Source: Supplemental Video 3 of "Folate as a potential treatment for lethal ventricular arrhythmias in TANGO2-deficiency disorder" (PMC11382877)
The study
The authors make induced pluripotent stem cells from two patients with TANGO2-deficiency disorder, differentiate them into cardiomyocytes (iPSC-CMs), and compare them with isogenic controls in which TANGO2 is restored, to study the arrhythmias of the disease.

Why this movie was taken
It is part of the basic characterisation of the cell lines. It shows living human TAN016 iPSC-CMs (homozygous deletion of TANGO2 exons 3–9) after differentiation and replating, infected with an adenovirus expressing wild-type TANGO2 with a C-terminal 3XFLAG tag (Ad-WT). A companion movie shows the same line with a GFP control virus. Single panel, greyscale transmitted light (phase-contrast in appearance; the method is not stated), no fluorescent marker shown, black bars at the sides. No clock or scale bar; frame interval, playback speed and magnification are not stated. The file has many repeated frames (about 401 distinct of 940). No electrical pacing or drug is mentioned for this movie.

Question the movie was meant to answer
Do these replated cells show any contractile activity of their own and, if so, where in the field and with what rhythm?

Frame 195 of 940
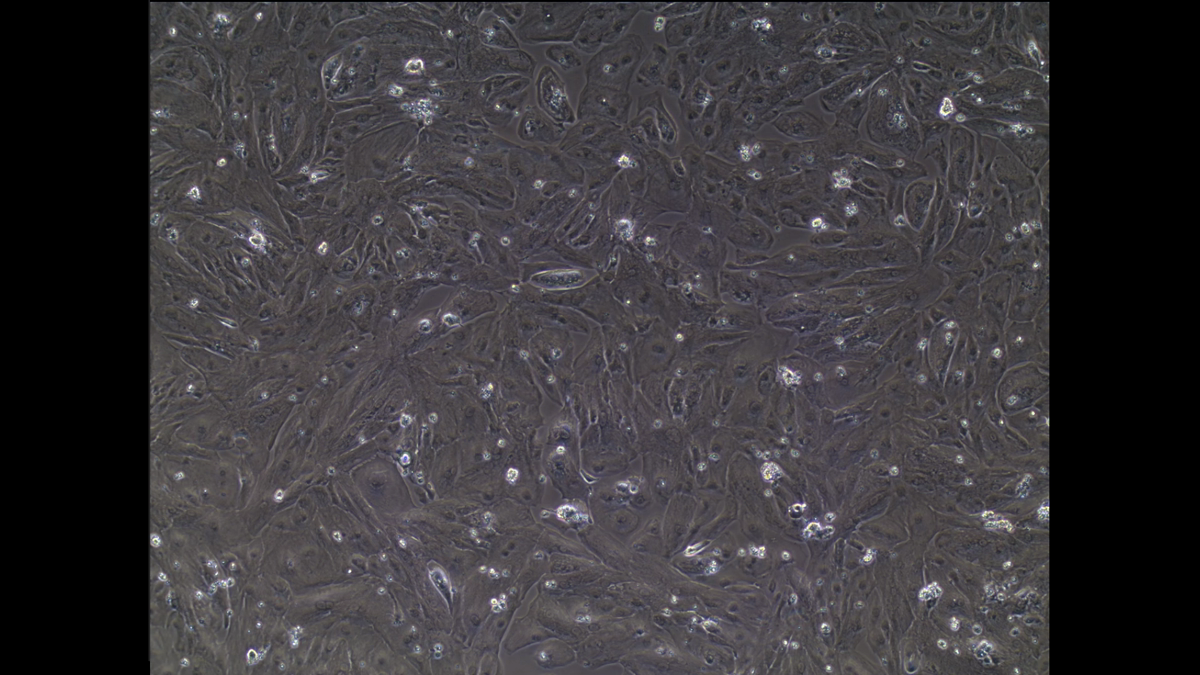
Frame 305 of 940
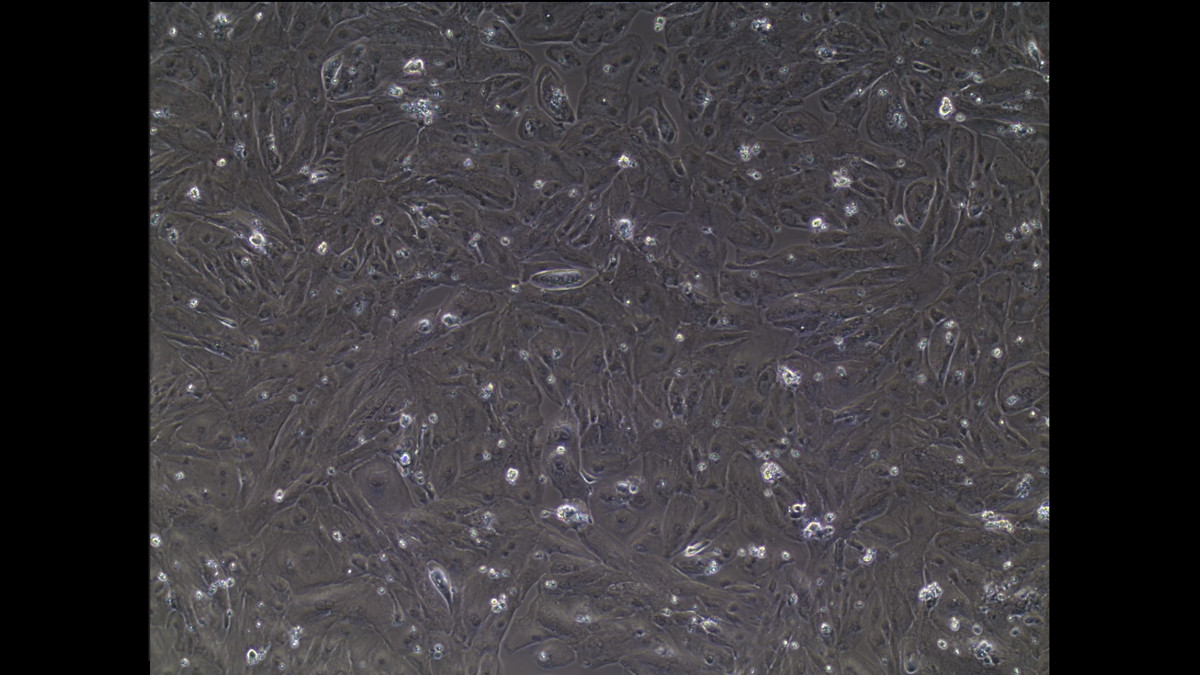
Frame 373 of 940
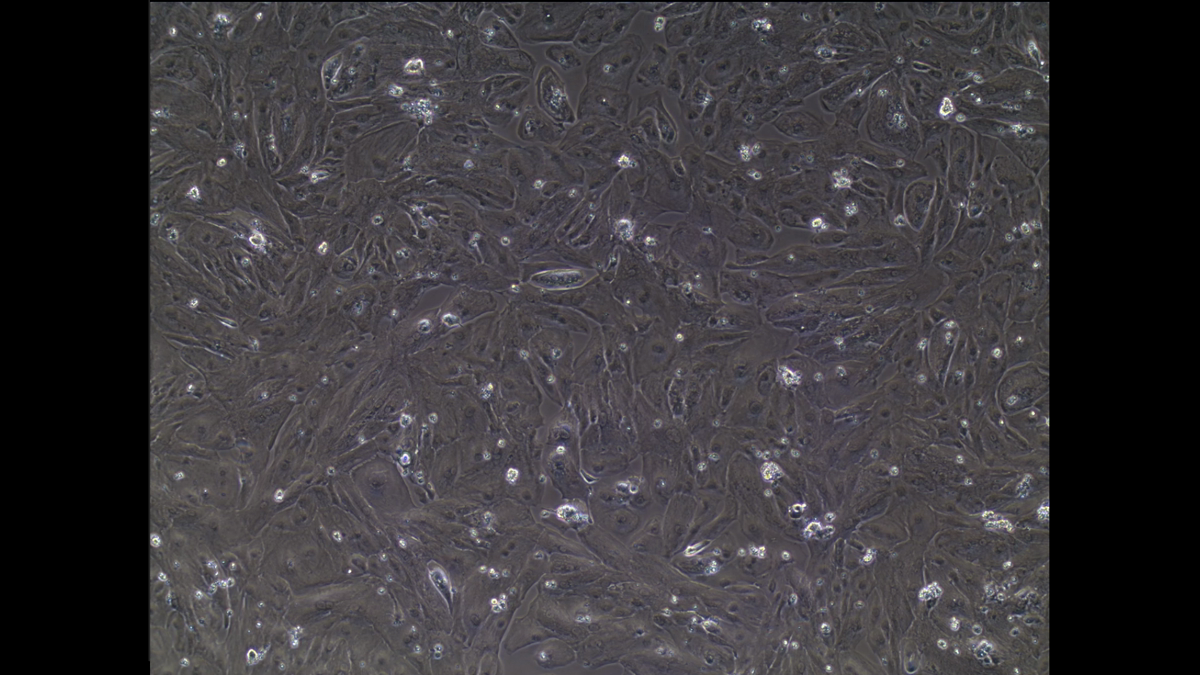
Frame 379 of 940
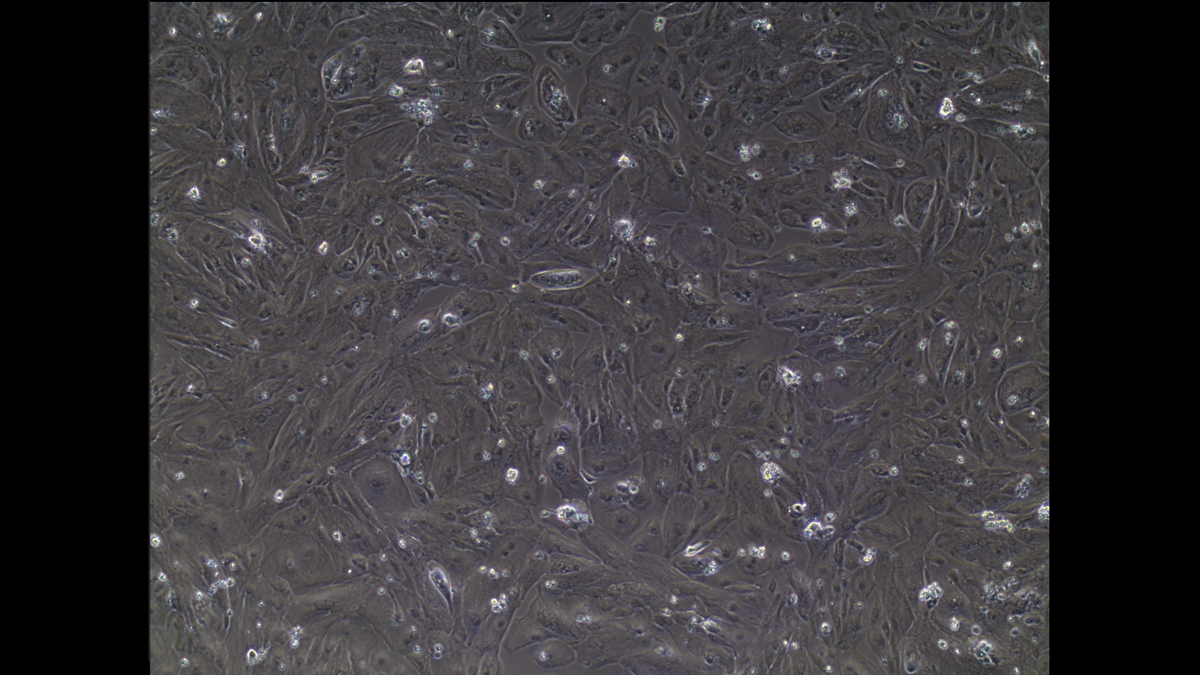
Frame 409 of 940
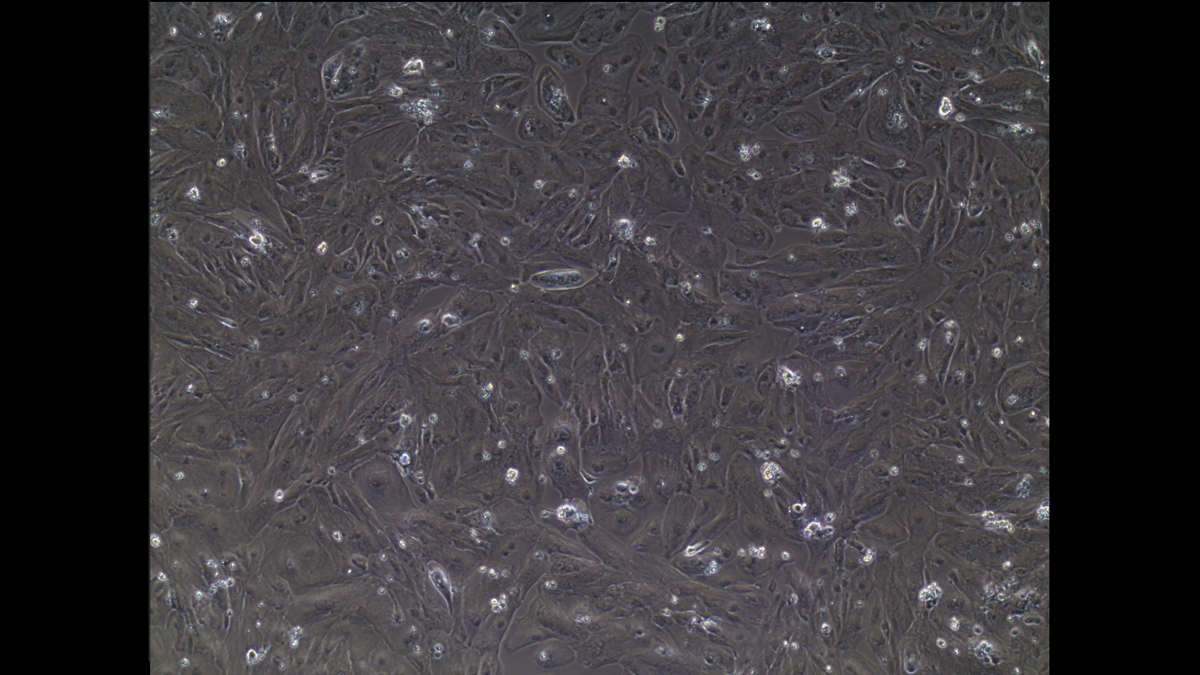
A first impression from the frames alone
Local movements between beats keep a steadier delay from the preceding sheet beat than from the next one. In the frames, as measured in the notes, one or both clumps shift and recover while the sheet rests, starting at about 161, 317, 487/501, 671 and 861. The delays after the preceding sheet onset (27, 195, 371, 543, 739) are about 134, 122, 116/130, 128 and 122 frames. The waits until the next sheet onset are more scattered: about 34, 54, 56/42, 68 and 36. Inference: the sheet beat probably sets the timing of the local event, and the local event does not appear to trigger the next beat. Candidates are a triggered after-contraction from sarcoplasmic reticulum calcium release, or a weakly coupled focus that the sheet resets and that then reaches threshold first. From established knowledge, after-depolarisations can underlie triggered arrhythmia, so this matters in an arrhythmia model. A passive mechanical cause or late local settling is not excluded, and there are only five pauses.

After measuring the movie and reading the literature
Scattered heart cells twitch between sheet beats
While a sheet of lab-grown heart cells rests between beats, scattered small patches give brief twitches of their own (89 counted in five pauses), also in three sister cultures, but there is no good evidence that each patch keeps a fixed delay after the last sheet beat.

The sheet of cardiomyocytes in this movie beats six times, and between beats it is not silent. The test the reader's claim most needs came out against it. If each local focus kept its own delay after the sheet beat, delays would be more alike within a focus than between foci. They are not: SD 19.4 frames within foci, 19.0 overall, permutation p=0.65 (15 foci, 54 events). The delay is somewhat steadier than the wait (19.4 against 24.4), but without the one long pause this shrinks to 19.7 against 20.9. The reader's own five delays look tight (SD 6.8 against 14.4), yet the paired test gives p=0.24, and the series joins two clumps that move separately.

The movements themselves are real. The upper-right clump shifts and recovers in 5 of 5 pauses and the right-edge clump in 4 of 5, by 0.2-0.5 pixel, with a quiet null. They are two of many: 89 events in five pauses, against 4 when block positions are shuffled. Keyframes produce field-wide steps, which spoiled my first count and were then removed. Compression limits timing to about 6-8 frames.

The same foci move at the sheet beat in 89 of 90 cases. The plainest reading is that weakly coupled cells or small groups sometimes contract by themselves in the rest phase. This is inference: motion does not show whether a patch is pulling or being pulled, and neither voltage nor calcium was recorded. Triggered calcium release and mechanical pull remain open. A simple 'longer wait, more escape beats' rule also fails. It fits Ad-WT (8, 16, 25, 35 and 5 events), but equal early windows show the same trend, and Ad-GFP and TAN002 do not follow it.

Local twitches are present in all three other replated movies opened, including the corrected line (36, 21 and 79 events). They are therefore not a mark of TANGO2 loss, though with one movie per line the rates cannot be compared.

The paper cites these movies only for spontaneous contraction. Its field potentials, beating rates and averaged one-second calcium traces do not show local events. The nearest opened work reports locally uneven contraction in hiPSC-CM monolayers on rigid plastic; multifocal activity, falling regional synchrony and phase resetting are also in print. What is left is a modest description: frequent local rest-phase twitches in four movies, cause untested.

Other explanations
1) Triggered after-contraction (SR calcium release or delayed after-depolarisation) in single cells: about 0.2. For: local, brief, after relaxation. Against: loose delays, missing in some pauses, present in rescued and corrected lines. The paper's averaged 1 s calcium traces at 1 Hz pacing cannot show a late event in a longer unpaced pause, so they neither support nor exclude it.
2) Passive or mechanical: late settling, or pull from a contracting neighbour, as in multiphasic motion on rigid plastic: about 0.15. For: known in hiPSC-CM monolayers, and motion alone cannot separate pulling from being pulled. Against pure settling: abrupt start after a flat rest, timing changes from pause to pause.
3) Codec, focus or drift: about 0.03 as the whole cause; shuffle null 4 events against 89.
4) Timing only: a common refractory period followed by irregular firing, with no clock in each focus. This fits the focus-identity result at least as well as reset does.
5) Timing only: free-running foci. The reader's onsets leave a residual SD of 10-13 frames around a period of about 175, against 5-7 after the preceding beat; disfavoured, not excluded at n=5.

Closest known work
Nearest opened: PMC9299844 (passages): hiPSC-CM monolayers on rigid surfaces show multiphasic, locally different contraction despite identical action potentials. Same: label-free local motion out of step with the sheet. Different: within the contraction, not after relaxation.
PMC4452796 (passages): rat monolayers with shifting multifocal spontaneous activity, discussed with coupling; propagating, calcium-mapped.
PMC4710702 (passages): regional calcium synchrony in human iPSC-CM clusters falls with time on plate; no timing relative to a sheet beat.
PMC12900431 (passages): phase resetting measured in hiPSC-CM spheroids and modulated parasystole modelled; whole spheroids, imposed stimuli.
Abstract or title only: PMC8178324, PMC13271624 (synchrony and weak coupling), PMC3433449 (delayed after-depolarisations in CPVT iPSC-CMs).
What is left as new: only the description of many local twitches in the rest phase of a beating hiPSC-CM sheet, in these four movies. My search was limited, so absence in print is not shown.

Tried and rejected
Focus-specific fixed delay: not supported (permutation p=0.65). Escape rate rising with pause length as a general rule: rejected (not seen in Ad-GFP or TAN002 at the same threshold; early-window count correlates equally). Keyframe artefact or uncorrelated noise as sole cause: rejected. Sheet-wide after-contraction: rejected, foci fire at different times. TANGO2-loss-specific event: not supported, present in Ad-WT and TAN002corr; one movie per line, so no ranking. First count (110 in Ad-WT) discarded for keyframe contamination.

